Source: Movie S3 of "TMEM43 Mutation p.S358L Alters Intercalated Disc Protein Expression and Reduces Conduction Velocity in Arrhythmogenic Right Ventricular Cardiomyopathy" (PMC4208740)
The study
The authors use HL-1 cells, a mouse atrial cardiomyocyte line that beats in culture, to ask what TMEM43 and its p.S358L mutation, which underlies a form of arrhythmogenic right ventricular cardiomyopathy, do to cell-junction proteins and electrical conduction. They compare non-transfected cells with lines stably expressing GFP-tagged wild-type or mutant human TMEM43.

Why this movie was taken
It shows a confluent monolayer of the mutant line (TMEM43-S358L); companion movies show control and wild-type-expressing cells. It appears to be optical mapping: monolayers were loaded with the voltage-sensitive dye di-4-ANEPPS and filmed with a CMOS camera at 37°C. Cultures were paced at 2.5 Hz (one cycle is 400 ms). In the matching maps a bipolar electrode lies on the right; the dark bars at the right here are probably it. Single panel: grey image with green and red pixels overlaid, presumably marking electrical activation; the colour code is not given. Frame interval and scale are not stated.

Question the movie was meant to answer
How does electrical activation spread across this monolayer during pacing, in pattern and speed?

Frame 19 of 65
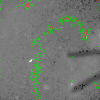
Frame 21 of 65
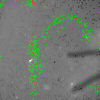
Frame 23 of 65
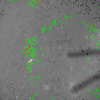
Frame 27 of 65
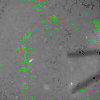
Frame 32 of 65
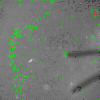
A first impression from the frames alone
The fading crest may be true local block, because the older wave later runs through cells the crest should have left refractory. Seen: the first paced crest nears the upper border, thins at frames 22-23 and is almost unmarked by frames 27-28. The older wave's end then travels along that border through the cells above the electrode at frames 35-43. Inference: at its earlier speed the crest should have excited those cells around frame 31, only about a quarter of a cycle before the older wave passed. Either the crest failed or was much delayed there, leaving excitable cells, or these cells recover very quickly. The notes favoured lost detection, which does not by itself explain how the older wave got through. Block of a paced front at one edge would also supply the path needed for the returning wave.

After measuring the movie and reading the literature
Heart-cell patch misses one paced beat
In one film of heart-derived cells carrying a disease mutation, a patch near the upper edge failed to fire with one paced wave and fired at the next, and an older wave then crept along a narrow border strip the blocked wave had not excited; the one wild-type film also has areas that follow only alternate beats, so the failure cannot be pinned on the mutation.

Two limits first. The files hold a processed display, so raw upstrokes cannot be read, and the mutant movie covers only two paced crests. What follows rests on one block event.

In this sheet of TMEM43-S358L HL-1 cells, the first crest climbs at about 2 px per frame and stops at y 16-17 at frames 21-22. Of 48 small blocks in the upper region, 14 stayed silent until the next cycle and 4 fired only with the older wave; 15 fired in both cycles, 8 fired in the first but not again before the film ended, and 7 never fired. Dim signal is a poor account, because three silent patches (0, 0 and 33 marks at frames 22-33) later gave 173-279 marks, and the darkening of unmarked pixels, a second readout, agrees. One measurement speaks against complete block: the central patch cleared slightly in frames 22-33, about 40% of a full beat, so the crest may have entered weakly and died.

The older wave then ran along the border from x about 37 at frame 25 to about 70 at frames 42-44, through a strip about 8 px deep. The reader's main inference, that the crest had failed and left excitable cells, therefore holds in that strip. It does not hold for the whole region: the patch beneath stayed silent until frames 53-55. Block was also local, since the crest slowed and met the older wave on the left and kept climbing at the right edge.

The cause is untested. Slow recovery alone is awkward: the central patch, silent for at least 34 frames, still did not fire when the older wave passed beside it. It fired where crest 2 and a front returning from the border met. Weak coupling is a reasonable inference. Whether that front is the older wave is likely, but the join at frames 44-48 is unseen. A 2:1 rhythm is suggested only by recovery levels at the film's start.

The comparison films count against a mutation-specific reading. In wild-type Movie S2, 65 of 300 active blocks alternate strictly between strong and weak beats, and the pattern repeats better at 32 frames than 16 (r 0.94 against 0.81). One of five patches there followed a less regular pattern. Control Movie S1 has one beat.

The paper names "wave breaks" for Movie S3 and says pacing was chosen to ensure 1:1 capture. Fig S4 plots one cycle, with black gaps in both wild-type and mutant maps. The nearest opened paper, PMC4829862, describes alternans islands with wavebreak in slowly conducting monolayers. What remains is the place and sequence of one failure, and alternate-beat failure in one wild-type film: a new case of a known kind.

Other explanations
1. Lost detection or dim signal. About 10%. For: noise is highest in the upper right (SD 5.4 against 1.1-1.2), and C has a small clearing in frames 22-33. Against: full responses in the same pixels at 48-55.
2. Decremental entry, the crest dying within patch C rather than at its edge. Not excluded (the same clearing); a form of block.
3. The marks at 35-43 are a delayed crest. About 7%. Against: C, between crest and border, is unmarked (4 marks), and the track runs left to right.
4. Very fast recovery, two upstrokes in the strip in frames 24-43. About 3%. Against: 0 of 48 blocks fired with the older wave and again in cycle 2 at thresholds 0.2 and 0.25 (1 at 0.15). For, weak: at y0-8 the 4-px columns from x64 and x68 are marked twice, 18 and 14 frames apart.
5. Refractory block in a slowly recovering patch. Possible, but C's silence beside the older wave speaks against it as the sole cause.
6. Returning front entered from outside the field. About 40% for that element.
7. Specific to S358L. Not supported: alternate-beat failure in 65 of 300 blocks of the one wild-type film.
8. Dead or cell-free edge. Excluded for the patches that fired.
9. Irregular pacing. Unlikely: crest speed at x60-70 repeats (1.84, 1.79 px/frame).

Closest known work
Nearest opened: PMC4829862 (passages), rat ventricular monolayers and models: slow conduction, reduced connexin43 and rapid pacing give islands of opposite alternans phase with wavebreaks at their borders. Same: slow sheet, local beat-to-beat difference, break at a boundary. Differs: alternating action-potential duration, not shown to be a missed beat; ventricular cells.
PMC3938655 (passages), HL-1 clones on electrode arrays: uncoupling gives block and fast activation attributed to reentry; pacing above 4 Hz slows conduction. Same cell line; no spatial map of missed beats in the passages read. It cites Hong et al. 2008, spiral reentry in HL-1 layers (title only).
PMC4208740 (source): same film, "wave breaks" named.
PMC6062105, PMC6438583: search openings only.
Left as new: where crest 1 failed, which cells the older wave used, and alternate-beat failure in the wild-type film.

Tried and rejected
Withdrawn: recovery within 18 frames in strip D. Its two mark peaks come mostly from different columns, with only two 4-px columns marked twice.
Replaced: the first wild-type count, 70 of 291, chose each block's phase to favour alternation; the stricter count is 65 of 300.
Wild-type patches: four of five give strong beats of 0.61-0.79 and weak ones of 0.00-0.16; the fifth (x0-10,y12-22) fired strongly in one of four windows, so it is not 2:1.
Not possible: raw fluorescence (display is fixed background with thresholded overlay); refractory period; alternation in S1. Simple beat counts in S3 were noisy.

